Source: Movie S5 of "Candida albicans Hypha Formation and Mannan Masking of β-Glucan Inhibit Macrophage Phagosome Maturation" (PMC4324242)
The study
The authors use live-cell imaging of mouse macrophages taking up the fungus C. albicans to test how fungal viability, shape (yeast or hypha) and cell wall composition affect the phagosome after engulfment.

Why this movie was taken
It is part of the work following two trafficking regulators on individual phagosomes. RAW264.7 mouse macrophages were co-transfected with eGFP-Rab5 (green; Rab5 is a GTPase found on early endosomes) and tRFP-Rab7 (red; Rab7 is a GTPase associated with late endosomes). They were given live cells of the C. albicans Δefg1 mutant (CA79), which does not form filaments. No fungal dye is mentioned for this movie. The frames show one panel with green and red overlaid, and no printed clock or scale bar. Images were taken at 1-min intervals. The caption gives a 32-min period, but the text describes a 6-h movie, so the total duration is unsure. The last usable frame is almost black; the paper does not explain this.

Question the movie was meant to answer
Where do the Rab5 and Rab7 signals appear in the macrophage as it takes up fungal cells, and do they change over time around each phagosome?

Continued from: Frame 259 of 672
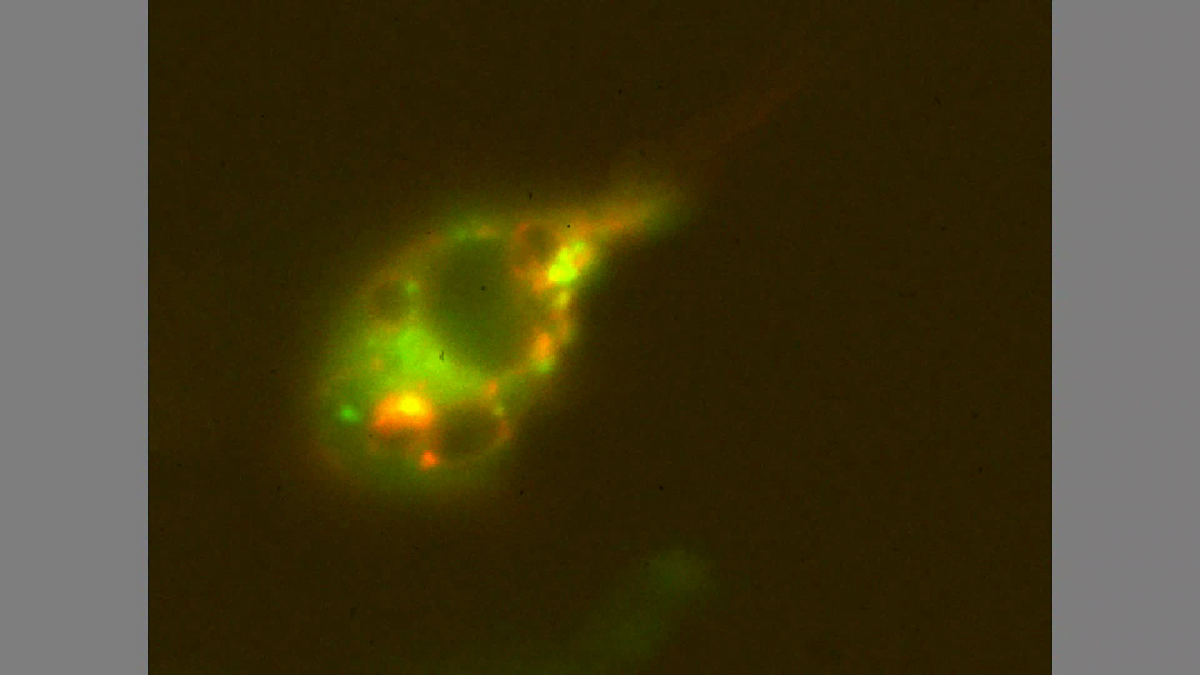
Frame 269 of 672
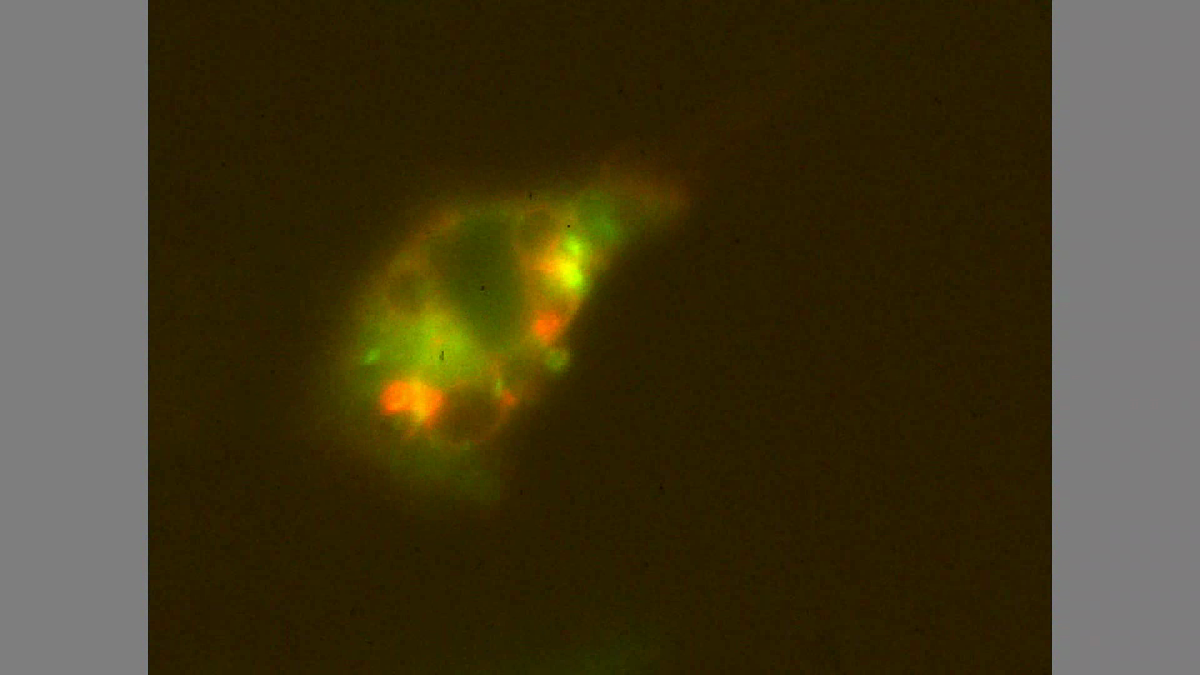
The macrophage continues to sort early from late endosomal membrane, and its late compartment keeps its Rab7 identity. The small vacuole wedged beside the older compartment disappears as the Rab7 body above it swings into its space, and the nearby Rab7 spots vanish too. The late endosomes have probably merged or collapsed together, although movement out of focus could look the same. The older compartment stays separately outlined, so its fusion with this body remains unproven.

At the margin, a mixed string of endosomes resolves into a compact Rab7 body and a small, rounded Rab5 vesicle with a faint rim. Two smaller Rab5 bodies may have fused to form it, and it shows no Rab7 acquisition.

At the process base, the Rab5-rich cluster persists and another rounded Rab5 body lies just beyond it, perhaps membrane still being recovered. The lost row of compartments has not come back into view. A faint, blurred swelling beside the withdrawn process leaves room for some of it to lie out of focus, so its fate is open. The weaker rims beside the nucleus coincide with general dimming, so they do not show Rab7 loss.

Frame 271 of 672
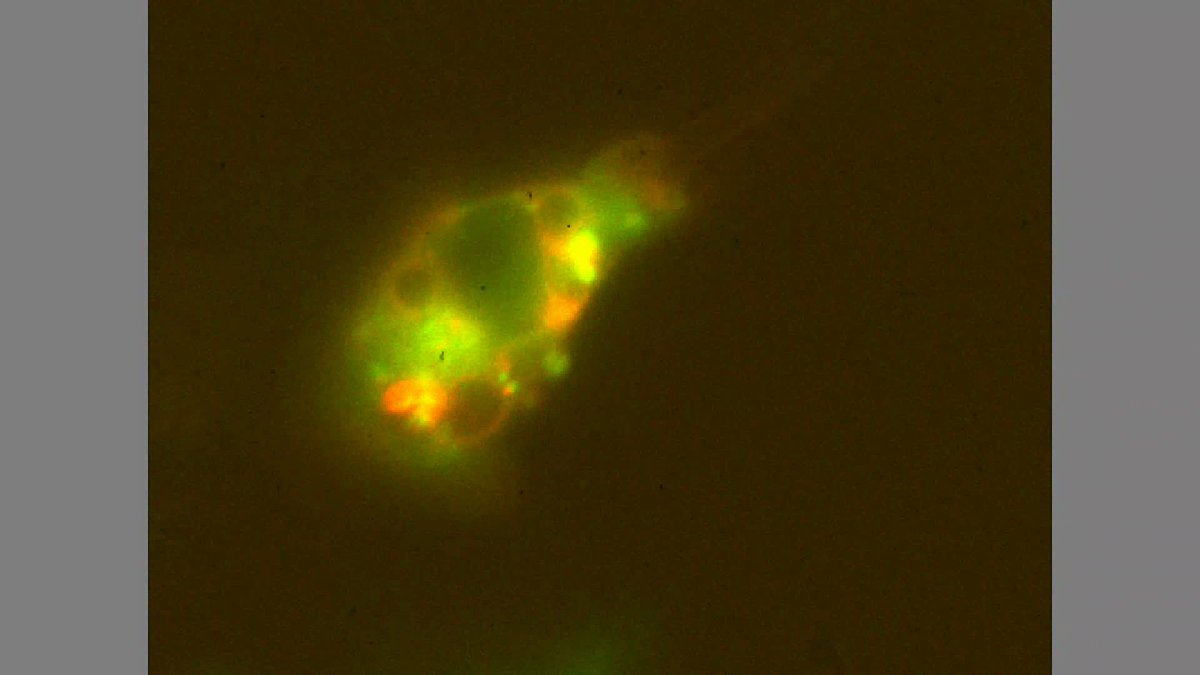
The macrophage's late compartments have kept their Rab7 membrane. The rims on both sides of the nucleus, weak a moment ago, are traceable again, and the large older compartment still has a thin Rab7 rim without a Rab5 coat. Cell and background brightened together, so this is recovered visibility rather than fresh recruitment, and it supports reading the earlier weakening as dimming.

Beside the older compartment, an elongated Rab5 endosome gives way to two small round ones, one touching a Rab7 spot at the wall. The endosome may have divided, or a neighbour may have come into focus; contact alone shows neither fusion nor conversion. The rounded marginal Rab5 vesicle persists without a Rab7 coat.

At the process base, the macrophage spreads a faint, broader lobe with a Rab5 body beneath it, while thin cytoplasm at the opposite end recedes. This is probably renewed ruffling, as no ring encloses a yeast. The nearby Rab5/Rab7 cluster now looks fused, but saturation could merge separate endosomes.

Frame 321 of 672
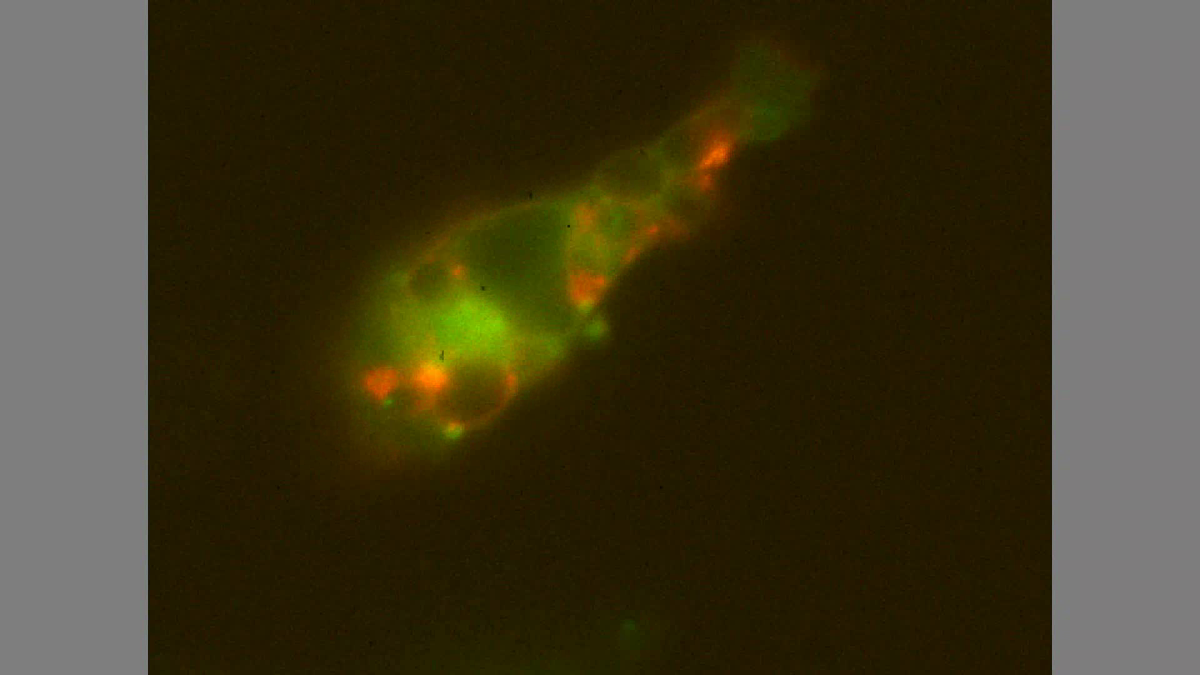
The macrophage rebuilds its side process and fills it with rounded compartments and late endosomes. The lobe I called empty ruffling was the start of this: a faintly outlined compartment appears inside it, then two or more line up as the process lengthens. Their thin, mixed outlines carry no bright Rab5 ring, so they do not look newly formed. A round body followed by an elongated one repeats part of the earlier row, so they are probably those yeast phagosomes back in view, though macropinosomes cannot be excluded without a fungal marker.

A Rab7 body forms or arrives in the process and rides outward with it to sit near the tip, probably carried along microtubules. The bright Rab5/Rab7 cluster at the base separates into distinct bodies, then loses Rab5 and leaves Rab7-rimmed membrane. This outpaces the general dimming, so recovered membrane may be maturing or dispersing.

Beside the older compartment, the Rab7 cluster divides into two bodies around a small dark vacuole. A Rab5 endosome reaches the compartment's wall, but its Rab7 rim persists and no Rab5 spreads along it.

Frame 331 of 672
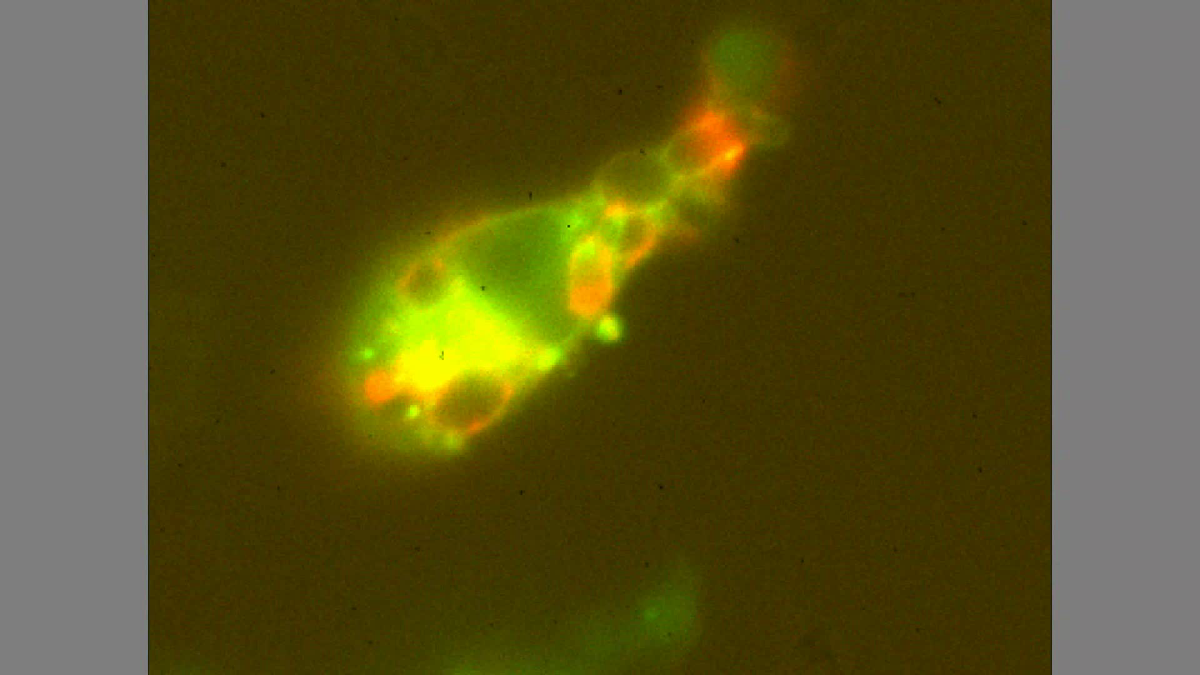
The macrophage holds its row of compartments in the side process and builds late membrane around those at its base. The rounded bodies keep much the same size and order, which fits walled yeasts or stable vacuoles better than rapidly shrinking macropinosomes; their thin, mixed outlines still carry no strong Rab5 ring. Beside the nucleus, the Rab7 body proves to be one end of an elongated compartment with a Rab7 rim, and its small neighbour also gains a clearer Rab7 edge. Both rims sharpen before the final brightening, so maturation is plausible, though focus may contribute.

At the Rab7 body above the older compartment, a ring-like Rab5 endosome appears, then the two signals overlap before Rab7 predominates again. This may be brief early–late endosome contact, but the channel balance shifts and Rab7 signal is missing at the key moment. The older compartment keeps its Rab7 rim. At the margin, a rounded Rab5-positive body persists without a Rab7 coat.

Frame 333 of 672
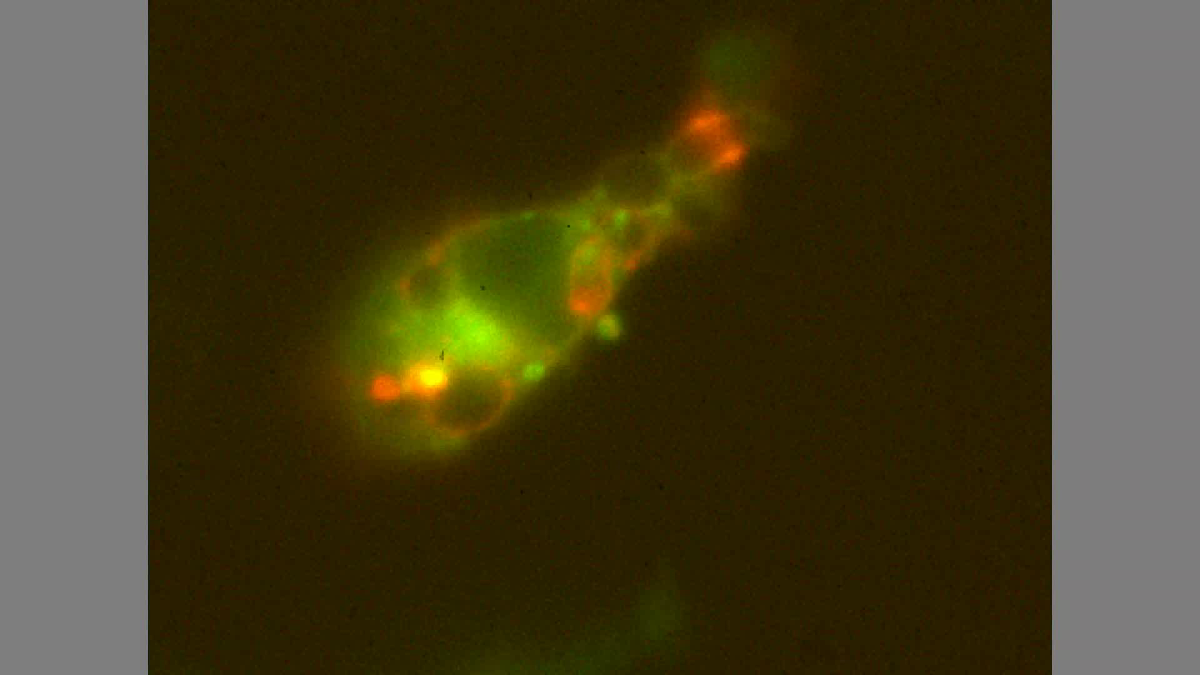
The macrophage keeps its compartments and their Rab identities, and no new handover is evident. Cell and background dimmed together, so the thinner rims are not Rab loss. The older compartment still has a continuous Rab7 rim without a Rab5 coat, and the row in the side process keeps its order, again favouring stable contents over collapsing macropinosomes.

The dimming separates what saturation had merged beside the nucleus. A diffuse Rab5-rich zone, probably crowded early endosomes plus cytosolic Rab5, lies apart from a compact Rab5/Rab7 body. That body touches the older compartment's wall and adjoins the Rab7 body, so early and late endosomes may be meeting there, although stacked endosomes could overlap in the same way.

The small Rab5 endosome near this site is gone. It may have joined the mixed body or left focus. Near the margin, another Rab5 endosome now looks like a small ring, consistent with an enlarged early endosome, and has no Rab7 coat.

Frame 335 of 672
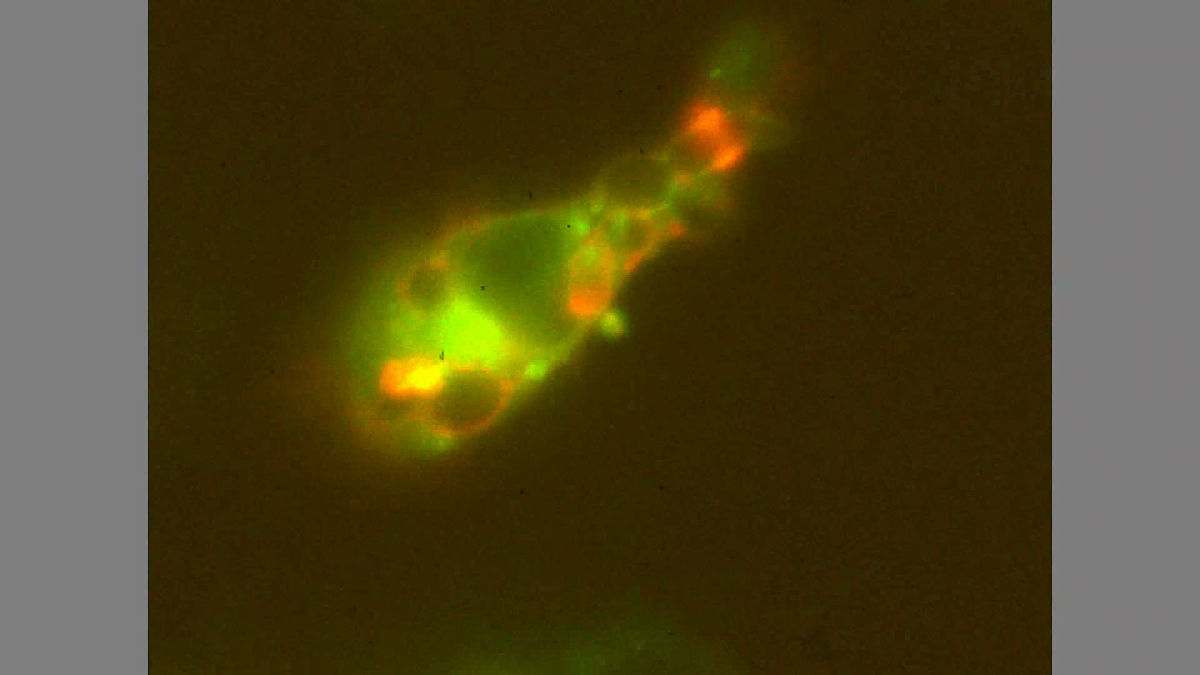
The macrophage brings its late endosome up against the mixed Rab5/Rab7 body beside the older compartment. The gap between the two has closed, leaving one elongated mass with a Rab7-rich outer end and a mixed inner end. Brightening alone would spread both bodies outward, yet the Rab7 body's outer edge has shifted inward, so it really moved, probably by transport along microtubules. The two ends still differ in Rab content, which fits docking or a very recent merger better than complete mixing. Saturation could hide a remaining boundary, so fusion is not shown.

The mass touches the older compartment's wall, but that compartment keeps its own thin Rab7 rim and gains no Rab5 coat. The elongated compartment beside the nucleus keeps its Rab7 concentrated at one end, and the row in the side process holds its order. Their sharper rims, and the stronger Rab5 zone beside the nucleus, come with a brighter background and do not show new recruitment.

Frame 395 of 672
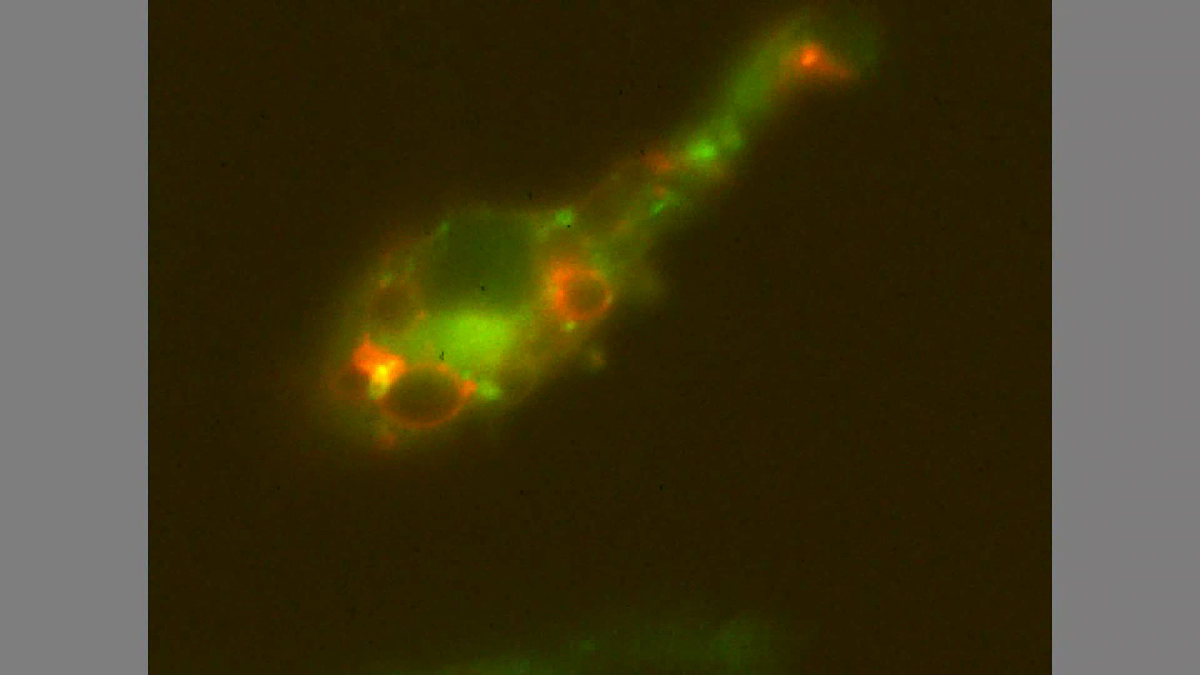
The macrophage concentrates late-endosomal membrane on a compartment beside the nucleus while its side process keeps remodelling. The small Rab7-edged neighbour rounds up and gains a complete Rab7 rim. The elongated compartment next to it shrinks, loses its outline and becomes a Rab7 patch, which ends as a thick crescent against the rounded compartment's inner side. Rab7 stands out here as the background falls, so recruitment or membrane delivery is likely, though the crescent may be docked rather than fused. The older compartment's Rab7 rim also sharpens without Rab5. The mass at its wall still has distinct Rab7 and mixed parts, which argues against complete mixing.

The process lengthens and thins, filling with Rab5 endosomes as the row loses its order. Near the tip, Rab5 condenses into a bright, closed outline around a rod-shaped body beside a Rab7 body, as expected for a newly coated phagosome. The outline then softens, but that part of the process keeps its breadth, so the body has probably left focus rather than collapsed. An elongated yeast cell fits this shape; a macropinosome remains possible because the fungus is unlabelled.

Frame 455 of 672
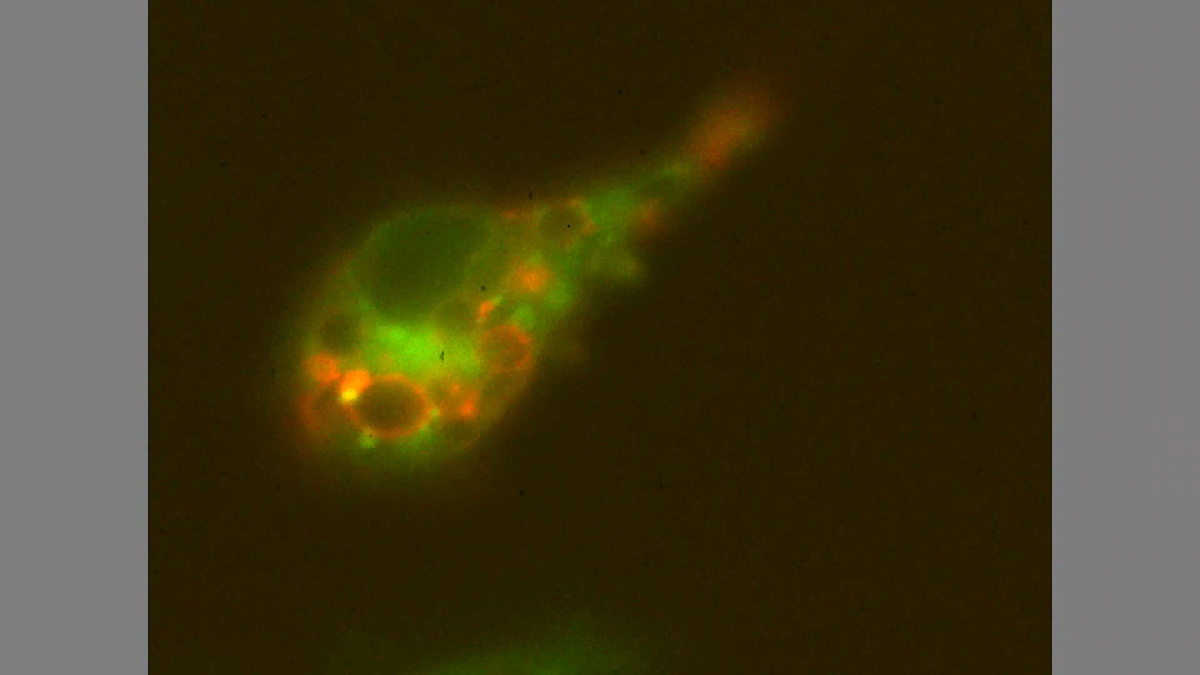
The macrophage reels in its side process and sends late-endosomal bodies back among its internal compartments. The process first stretches further, and a Rab5 outline near its tip sharpens around two elongated bodies joined at a pinched neck, so the one I said had left focus probably had. The process then shortens steadily, with its Rab7 body staying near the tip. The joined shape holds while it shortens, and an elongated dark compartment behind the Rab7 body is drawn toward the cell body before the outlines blur. That fits a short chain of walled yeasts being pulled in better than collapsing macropinosomes, though the fungus is not labelled.

Beside the nucleus, the Rab7 crescent parts from the rounded compartment, which keeps a thinner rim and moves toward the older compartment. The crescent was therefore probably a docked late endosome, not fused membrane. At the process base, another vacuole acquires a spotted Rab7 edge, perhaps as late endosomes attach.

New Rab7 bodies gather on the older compartment's nearer side, probably delivered by transport. Its own rim stays Rab7-rich, and nearby Rab5 spots never spread along it. The mixed mass at its wall again resolves into separate Rab7 and mixed bodies, favouring prolonged contact over complete merger.

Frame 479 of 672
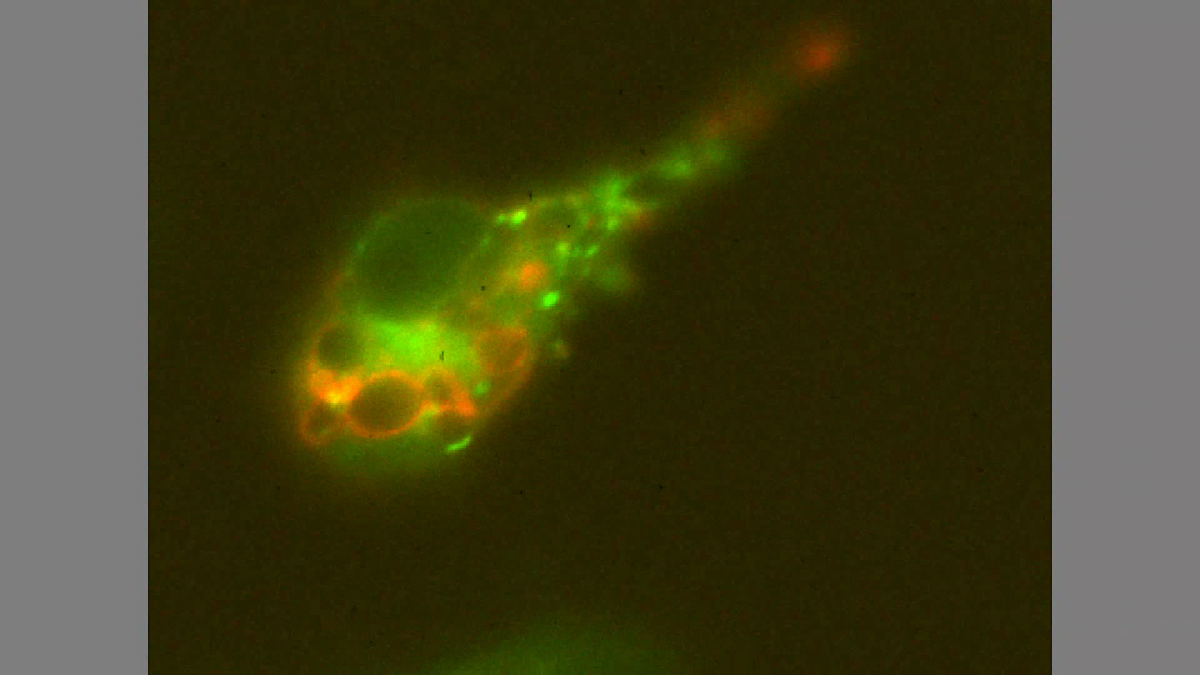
The macrophage re-extends its side process and loads its base with early endosomes, so the retraction I described was only temporary. The single Rab7 body near the tip resolves into two; the outer one rides out with the advancing tip, while the inner one brightens briefly and then fades. Discrete Rab5 endosomes multiply along the process base, probably from renewed endocytosis there, although sharper focus and a final shift toward Rab5 signal exaggerate the gain. None forms a ring around a yeast-sized body.

Around the older compartment, late membrane consolidates. Its Rab7 rim stays thick and continuous, and small vacuoles on both sides show clearer Rab7 edges. The neighbouring Rab7 bodies close up with the mixed body at its wall into one mass. A Rab5-bright spot persists inside that mass, only about a fifth weaker than before relative to the cell, so the mixed body has not clearly converted; prolonged contact with slow Rab5 loss fits as well as merger, and stacked bodies remain possible. Rab5 endosomes pass beneath the older compartment without coating it. The vacuole at the process base loses its Rab7 spots, so those late endosomes had probably only docked.

